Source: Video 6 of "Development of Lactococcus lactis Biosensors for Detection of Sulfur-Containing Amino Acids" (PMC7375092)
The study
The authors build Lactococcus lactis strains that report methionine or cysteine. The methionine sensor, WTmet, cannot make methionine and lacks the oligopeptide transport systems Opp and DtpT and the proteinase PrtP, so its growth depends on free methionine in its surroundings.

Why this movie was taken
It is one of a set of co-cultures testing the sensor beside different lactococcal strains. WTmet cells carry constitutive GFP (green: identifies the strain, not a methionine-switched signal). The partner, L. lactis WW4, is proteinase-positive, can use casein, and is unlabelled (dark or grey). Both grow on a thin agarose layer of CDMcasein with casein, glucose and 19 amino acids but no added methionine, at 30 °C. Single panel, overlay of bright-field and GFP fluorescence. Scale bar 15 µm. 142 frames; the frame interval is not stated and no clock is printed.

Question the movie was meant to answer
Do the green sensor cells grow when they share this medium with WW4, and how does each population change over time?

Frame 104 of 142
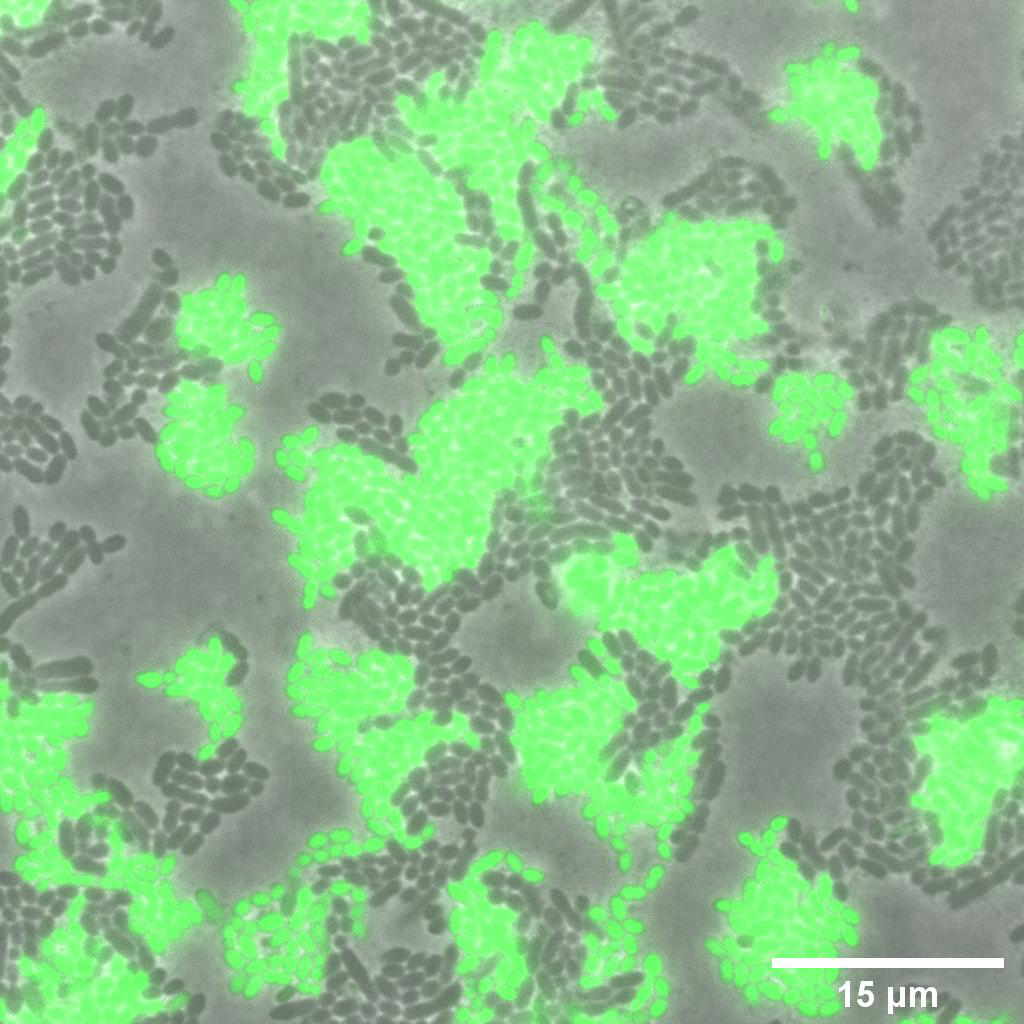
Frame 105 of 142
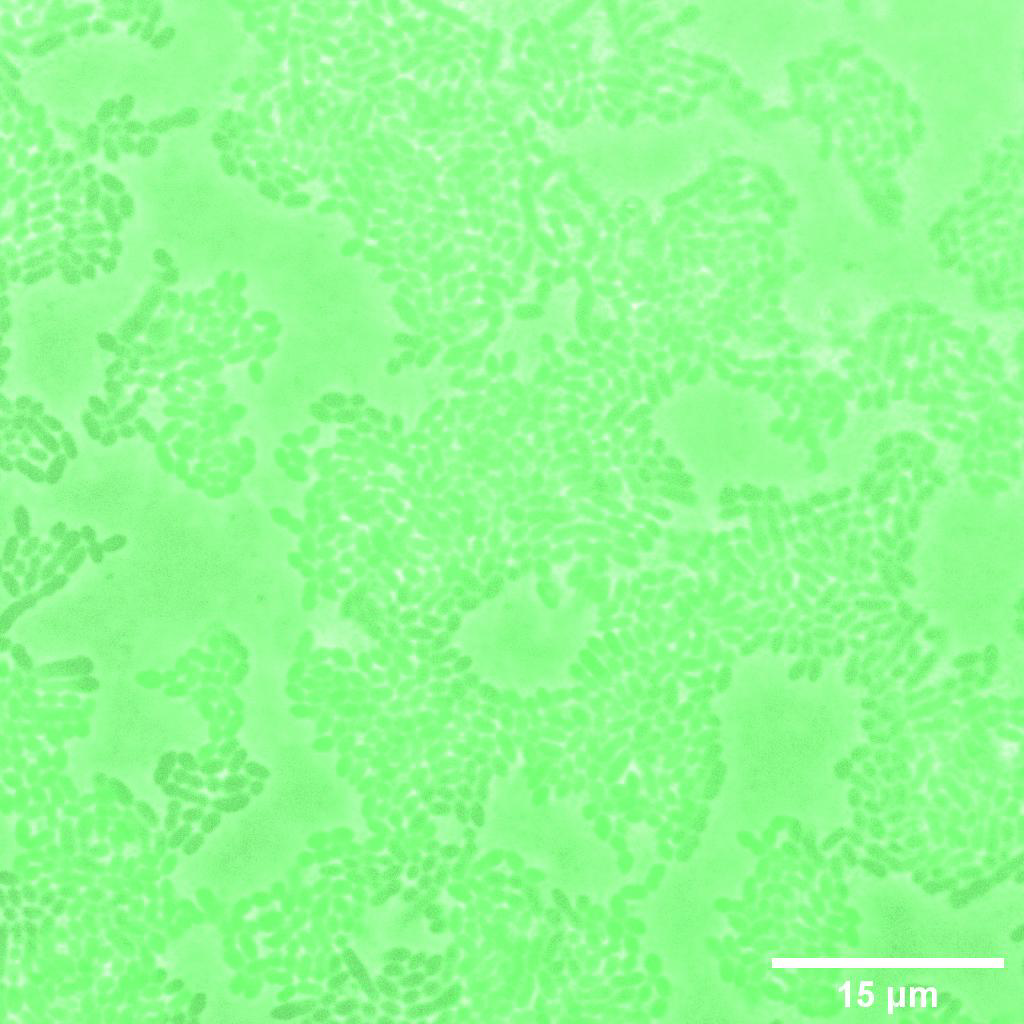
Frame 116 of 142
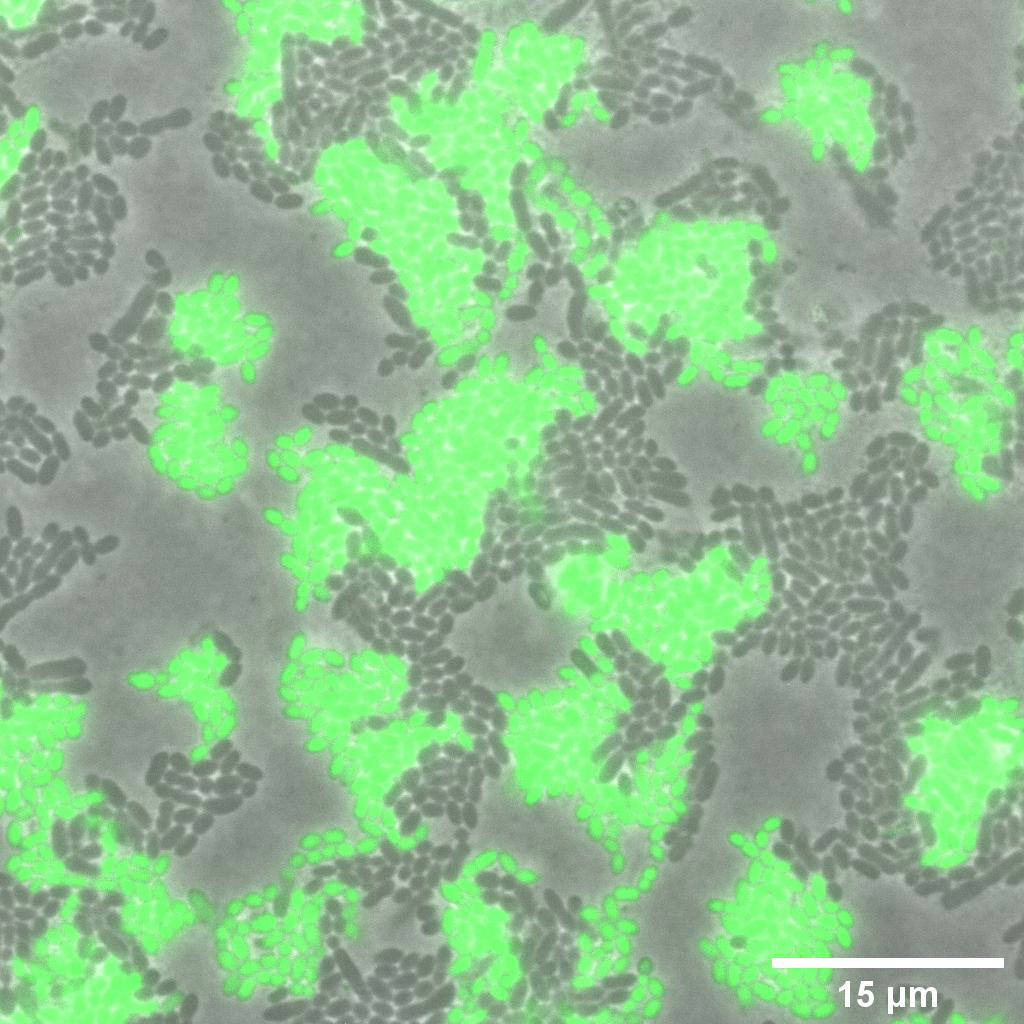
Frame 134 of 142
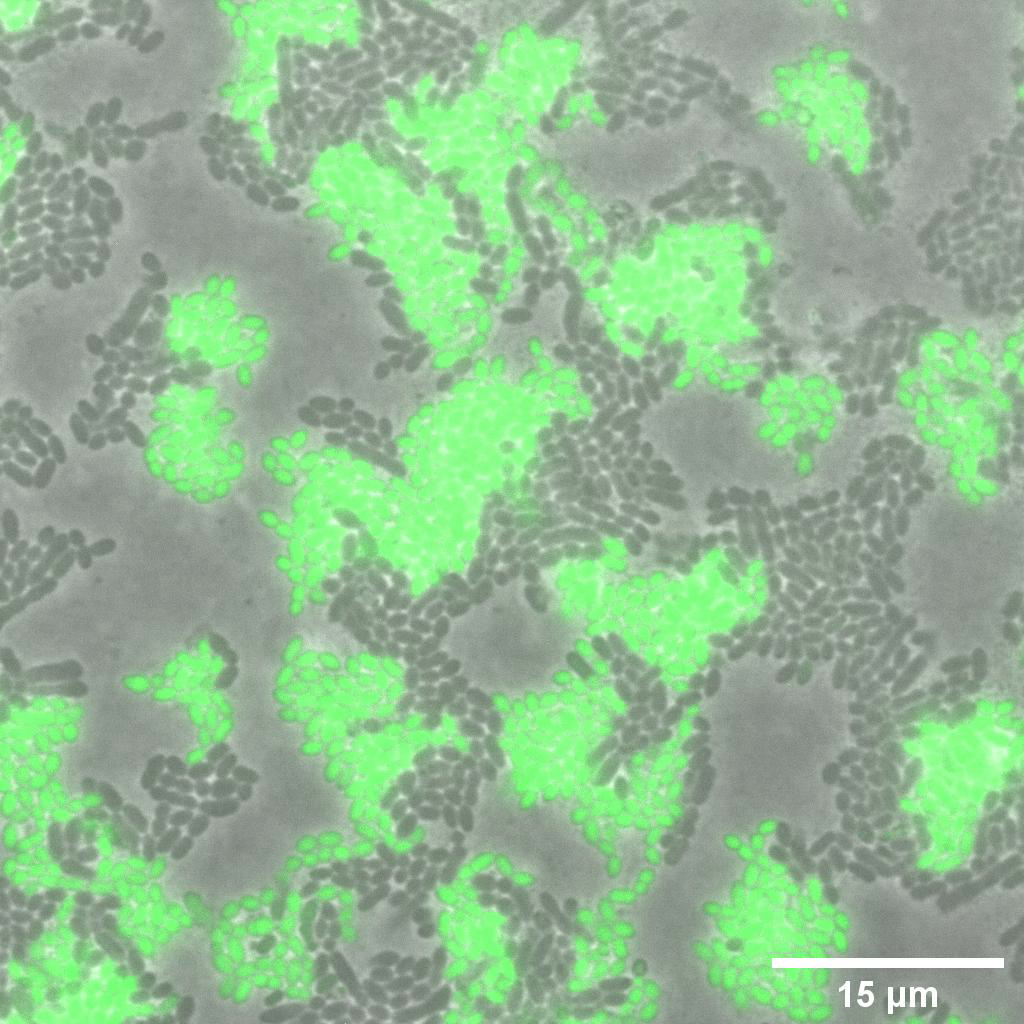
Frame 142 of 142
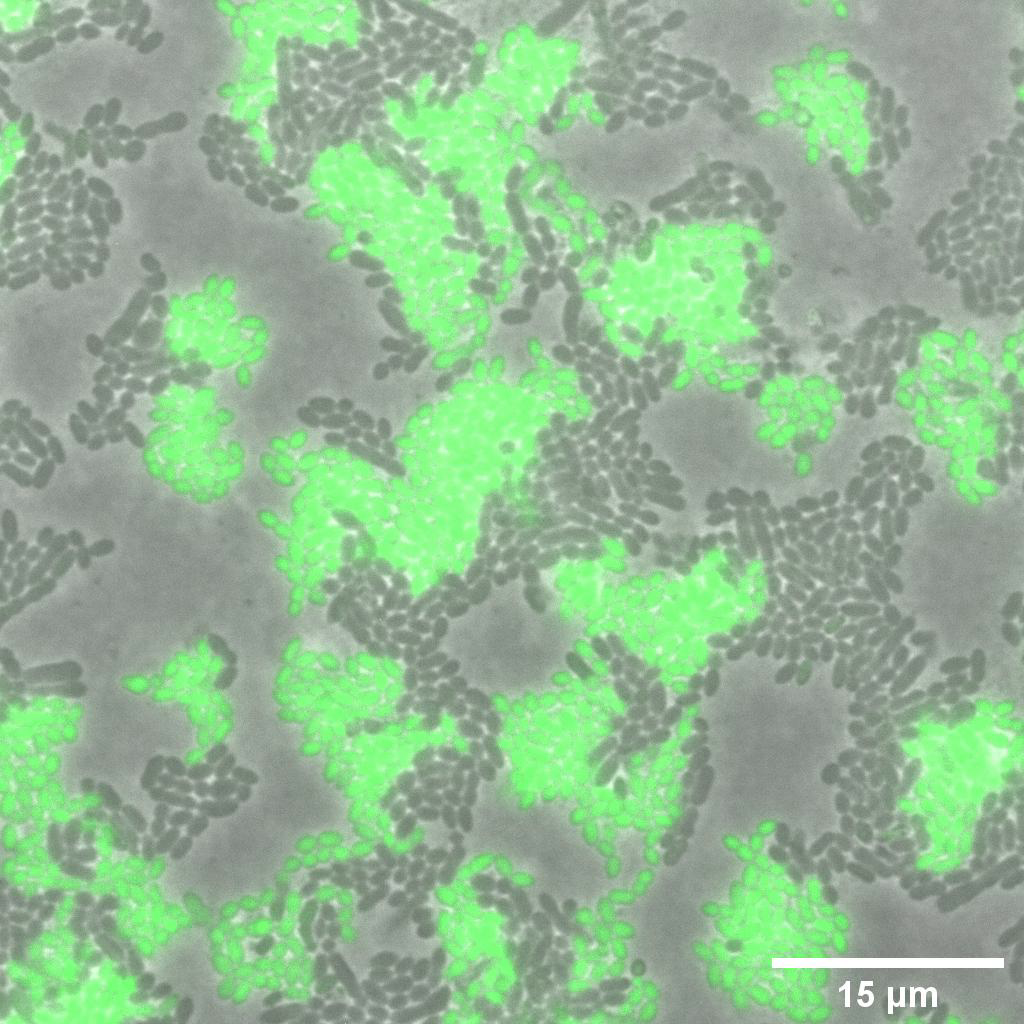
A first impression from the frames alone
Arrested WTmet cells abruptly lose GFP one at a time while mostly keeping their bright-field density. Seen: after both strains stop growing, individual WTmet cells fall to about half their GFP signal or less, often within one frame, while touching neighbours stay bright and the cell body usually remains dense. The cells do not recover. Established: many GFPs dim in acid, and leaky or de-energized cells cannot hold internal pH. Inference: each event may mark the moment a starved or acid-stressed cell loses pH control or membrane integrity, so a strain label would double as a single-cell death or de-energization reporter. A step in single cells is hard to explain by bleaching, and retained density argues against complete lysis.

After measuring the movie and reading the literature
Single arrested bacteria suddenly go dark
In one movie, long after growth has stopped, about 15 of roughly 590 green sensor bacteria each abruptly lose around half of their displayed green light and do not regain it; why they do so was not tested.

The tests that would settle the cause, a membrane dye, a pH sensor and rescue in neutral buffer, cannot be run on this video, so only the event itself is established.

In the WW4 co-culture the sensor population is static from about frame 88 (588, 601 and 587 green cells at frames 88, 120 and 141). In that period isolated WTmet cells abruptly dim while cells touching them stay bright. After registration and removal of washed frames there are 15 sustained drops above 35%, 12 timed to one frame, and none in the time-reversed search. A separate count gave 3 of 534 and 9 of 566 cells in two windows, with no rises. None of the 15 recovers. This is about 2-3% of green cells. Movement, focus or display changes should also produce rises. Most green cells were clipped at the display ceiling, so the losses are minimum values.

The claim that density is mostly kept is half right. Contrast is unchanged in 6 of 15. It falls by 12-30% in 6, but only 3 of these clearly paled relative to their neighbours. It is lost in 3, where displacement is possible. Moreover, 11 of 15 cells finish above the level of nearby unlabelled cells, so GFP loss is often incomplete. These counts weaken my first preference. Membrane failure remains the best guess at about 50%, since it alone covers paling and body loss; pH collapse in an intact cell, dimming GFP kept inside, is about 30%. The two may be successive stages.

Repetition is limited. Of five other movies opened, Movie 11 has 26 of 561 sites with a drop above 35%, but also 7 of 561 reverse rises, and mostly fades gradually; its step traces lack a clear bright-field change. Movie 8 has candidates only across a gap plus one at f83, and none timed in the clear frames afterwards. Movies 5 and 9 were too sparse or washed, and Movie 7 was only viewed.

Figures 4 and 5 and the passages of text and supplement that I read deal with growth and stop earlier. The nearest paper opened, PMC8719527, already shows by flow cytometry that constitutive GFP follows internal pH in stationary L. cremoris and that glucose-starved cells do not keep their gradient. What remains new is seeing the drop occur suddenly, cell by cell, in this one co-culture. That is a modest extension: rare, unsynchronised failure of single cells in an exhausted culture, cause untested.

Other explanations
(1) pH-gradient collapse with GFP kept inside and dimmed: about 30%. For: unchanged contrast in 6 of 15, remaining signal in 11 of 15; PMC8719527 shows this GFP principle in L. cremoris. Against: does not alone explain clear paling (3) or body loss (3); outside pH unknown. It may be the first stage of the same death. (2) Autolysis or prophage lysis as the general cause: about 10%; fits only the 3 body losses. (3) Displacement, focus or scaling: about 5% for the set (0 reverse events of 15), but possible for f103, f131 and f134 (41,486). (4) Bleaching or slow protein loss: about 5%; fits the common gradual decline and most fading in Movie 11, not one-frame steps.

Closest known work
Nearest: PMC8719527 (passages opened): constitutive GFP in stationary L. cremoris MG1363; GFP reads internal pH, glucose-starved cells do not keep a pH gradient, acid-arrested cells do. Same label principle and state; differs in flow cytometry of samples. Left as new: timed steps in single cells under the microscope. PMC4243816 (passages opened): constitutive eGFP plus propidium iodide as live/dead readout in E. coli; different organism and cause. PMC10865782 (abstract only): lambda lysis leaves a less refractile ghost. PMC13391539 (abstract only): pHluorin2 sensors of membrane damage.

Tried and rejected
First registration drifted over 50 px and gave hundreds of false events; replaced. Second pass gave false events around a green-wash frame; washed frames removed. Reverse search as control: 0 in Movie 6 from frame 86, but 7 of 561 in Movie 11 and over 30 in Movie 6 before frame 86. Movie 8 hits at f63-68 come with many reverse hits and were rejected as movement. Not run: Movie 7 traces, WW4 density steps, spatial clustering, GFP release into the surroundings (call limit). Cannot be run on these files: viability dye, pH sensor, neutral-buffer rescue, outgrowth, unclipped raw GFP.

